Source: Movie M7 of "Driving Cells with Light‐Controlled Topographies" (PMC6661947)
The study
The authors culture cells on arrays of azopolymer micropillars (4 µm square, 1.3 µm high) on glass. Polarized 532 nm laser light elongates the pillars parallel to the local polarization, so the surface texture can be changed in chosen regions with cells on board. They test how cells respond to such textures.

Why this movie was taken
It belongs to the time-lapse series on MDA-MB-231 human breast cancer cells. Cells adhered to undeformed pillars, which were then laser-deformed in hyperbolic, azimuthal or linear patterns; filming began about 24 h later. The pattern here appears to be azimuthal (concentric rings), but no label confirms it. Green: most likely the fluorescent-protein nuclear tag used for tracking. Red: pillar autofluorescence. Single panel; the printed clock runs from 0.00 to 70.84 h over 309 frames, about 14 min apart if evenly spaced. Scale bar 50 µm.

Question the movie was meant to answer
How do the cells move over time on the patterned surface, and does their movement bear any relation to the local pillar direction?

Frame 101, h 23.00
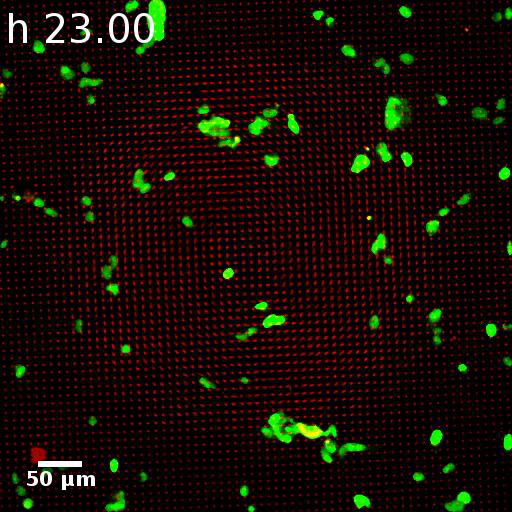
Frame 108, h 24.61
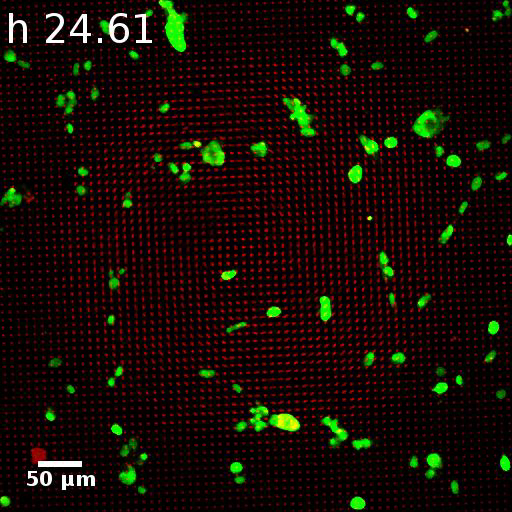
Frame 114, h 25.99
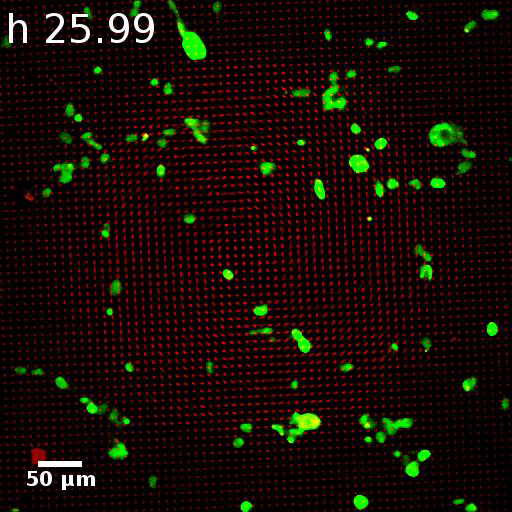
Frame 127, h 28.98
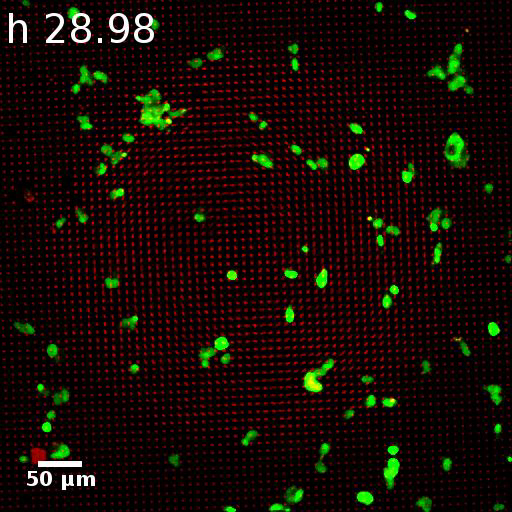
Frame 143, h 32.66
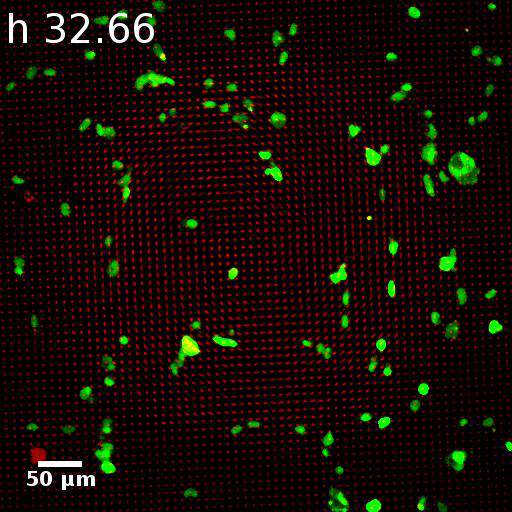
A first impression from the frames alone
Giant cell keeps a ring- or crescent-shaped tag signal around a dark hole while it migrates and deforms. Seen: from about h 22 to h 33 this giant repeatedly shows one large dark hole enclosed by bright signal, clearest at h 24.6-32.7, often with a dim skirt on one side. Dark patches are present in the large cell there from the first hours. The hole survives changes of shape and position, so it is not one bad frame. The cell later rounds and dims (about h 38-44). Established: doughnut-shaped nuclei can follow failed mitosis, and a large vacuole or an engulfed cell can push a nucleus into a crescent. Inference: a cell-in-cell event, a giant vacuole or a ring-shaped polyploid nucleus would each look like this, and any of them might relate to its later fading. The notes call it mottled but do not explain the hole.

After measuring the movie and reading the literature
Giant cancer-cell nucleus carries a lasting hole
One giant breast cancer cell showed a dark, roughly 10-micrometre gap in its glowing chromatin in most frames over about 36 hours while it crawled and changed shape, then rounded and faded within about an hour; what fills the gap cannot be told, and doughnut-shaped nuclei are already known in cancer cell lines.

What is missing comes first. No z-stack and no envelope, nucleolar or membrane marker exists for this cell, so what fills the hole cannot be tested. Everything below concerns one cell.

The bright signal is chromatin: the supplement says these MDA-MB-231 cells carry H2B-CFP, on the azimuthal pattern. The giant's tagged area, about 760-1000 um2, compares with a median near 160 um2 for other objects. Polyploidy or several nuclei is likely, but inferred.

The dark patch is real and older than claimed. It is visible from frame 1 to about frame 157, some 36 h. A lenient ring test passes in 129 of 159 frames, with a median diameter of 10.0 um (5-95%: 8.3-12.1); a strict test passes in 72 of 159, with no run longer than 10 frames. The closed ring is thus intermittent. Strict passes rise from 34% before frame 97 to 62% after. The measured position jumps in 24 of 64 steps in the reader's window, against 7 of 94 before, so continuity there rests partly on eye. Brightness in the hole stays near 0.4-0.5 of the rim.

The cell then rounds and loses two thirds of its signal between frames 166 and 171 while neighbours and pillars stay steady. Death or lifting out of focus would both do this; a link to the hole is untested.

I lean to a toroidal or horseshoe-shaped giant nucleus (38%), because the gap alternates between ring, notch and crescent. Such nuclei, with cytosol in the void, are a known sign of chromosomal instability. A giant nucleolus (24%) fits the size, and H2B-ECFP is often not seen in nucleoli. Several packed nuclei (18%) gains weight because 14 of 74 other unclipped large objects in this movie pass the strict test, mostly as clusters or touching nuclei. A vacuole or untagged engulfed cell (16%) could give a crescent, though none was seen entering.

In three other movies, all nine strict hits were viewed and none was a lasting hole; clipping makes that weak evidence. In the passages read and Figures 1-3, S4 and S5, the paper does not discuss this.

Overall: a confirmed single-cell observation, probably a new case of a known abnormal nuclear shape. Its duration is the only possibly new part.

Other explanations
1. Giant fused nucleolus, 24%. For: hole about 9% of nuclear area; steady roundish body; in DLD1 cells H2B-ECFP was reported in the nucleolus in only ~40%. Against: opens to the dim side, becomes a crescent. Test: nucleolar marker, not available.
2. Several nuclei or lobes packed round a gap, 18% (raised from 12%). For: dim side lobe; strict hits in 14/74 other unclipped large objects of the same movie look mostly like clusters or touching nuclei. Against: the rim mostly looks continuous and does not come apart before frame 160, whereas the other objects shown change within a few frames. Test: envelope marker and z-stack.
3. Vacuole or untagged engulfed cell indenting the nucleus, 16%. For: crescent phases; crescent host nuclei are described. Against: dark patch already at frame 1; no tagged body seen entering or staying in it; a review describes MDA-MB-231 as E-cadherin deficient, entosis induced by adding it. An earlier event or an untagged cell is not excluded.
4. Focus, compression or clipping, 4%. Against: lenient pass in 129/159 frames; giant unclipped (<20%) in 44/44 sampled frames; steady neighbours during the fading.

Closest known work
Nearest opened: PMC10822581 (passages): toroidal nucleus, doughnut with a void encompassing cytosol, found in 80% of screened lines. Same: doughnut chromatin. Differs: an image-counting tool; no long tracking of one giant in the passages read. Left as possibly new: only the duration in one crawling giant, and only if this is a toroid.
PMC10907354 (passages): entosis review, crescent host nucleus. Differs: no inner cell visible here.
PMC6165600 (passages): H2B-ECFP in the nucleolus in only ~40% of DLD1 cells; bears on the nucleolus rival.
PMC9960874 (passages): giant MDA-MB-231 cells after doxorubicin. Differs: drug-treated; no chromatin hole in the passages read.
PMC11354328, PMC4690326 (search results only): polyploid giant MDA-MB-231 cells.
The original 2021 report of toroidal nuclei cited by PMC10822581 was not found in the searches and not read.

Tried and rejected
Hole leads or trails migration: no relation (mean cosine 0.01, front fraction 0.49). Hole formed by engulfment during filming: dark patch present at frame 1. Fading from global focus loss or bleaching: neighbours and pillars steady. First grayscale-fill measure missed holes open to the dim side; replaced by a radial measure, whose position jumps in 31 of 158 steps, so my earlier statement that the hole drifts slowly is withdrawn. Holes in other movies: all 9 strict hits viewed, none persistent.

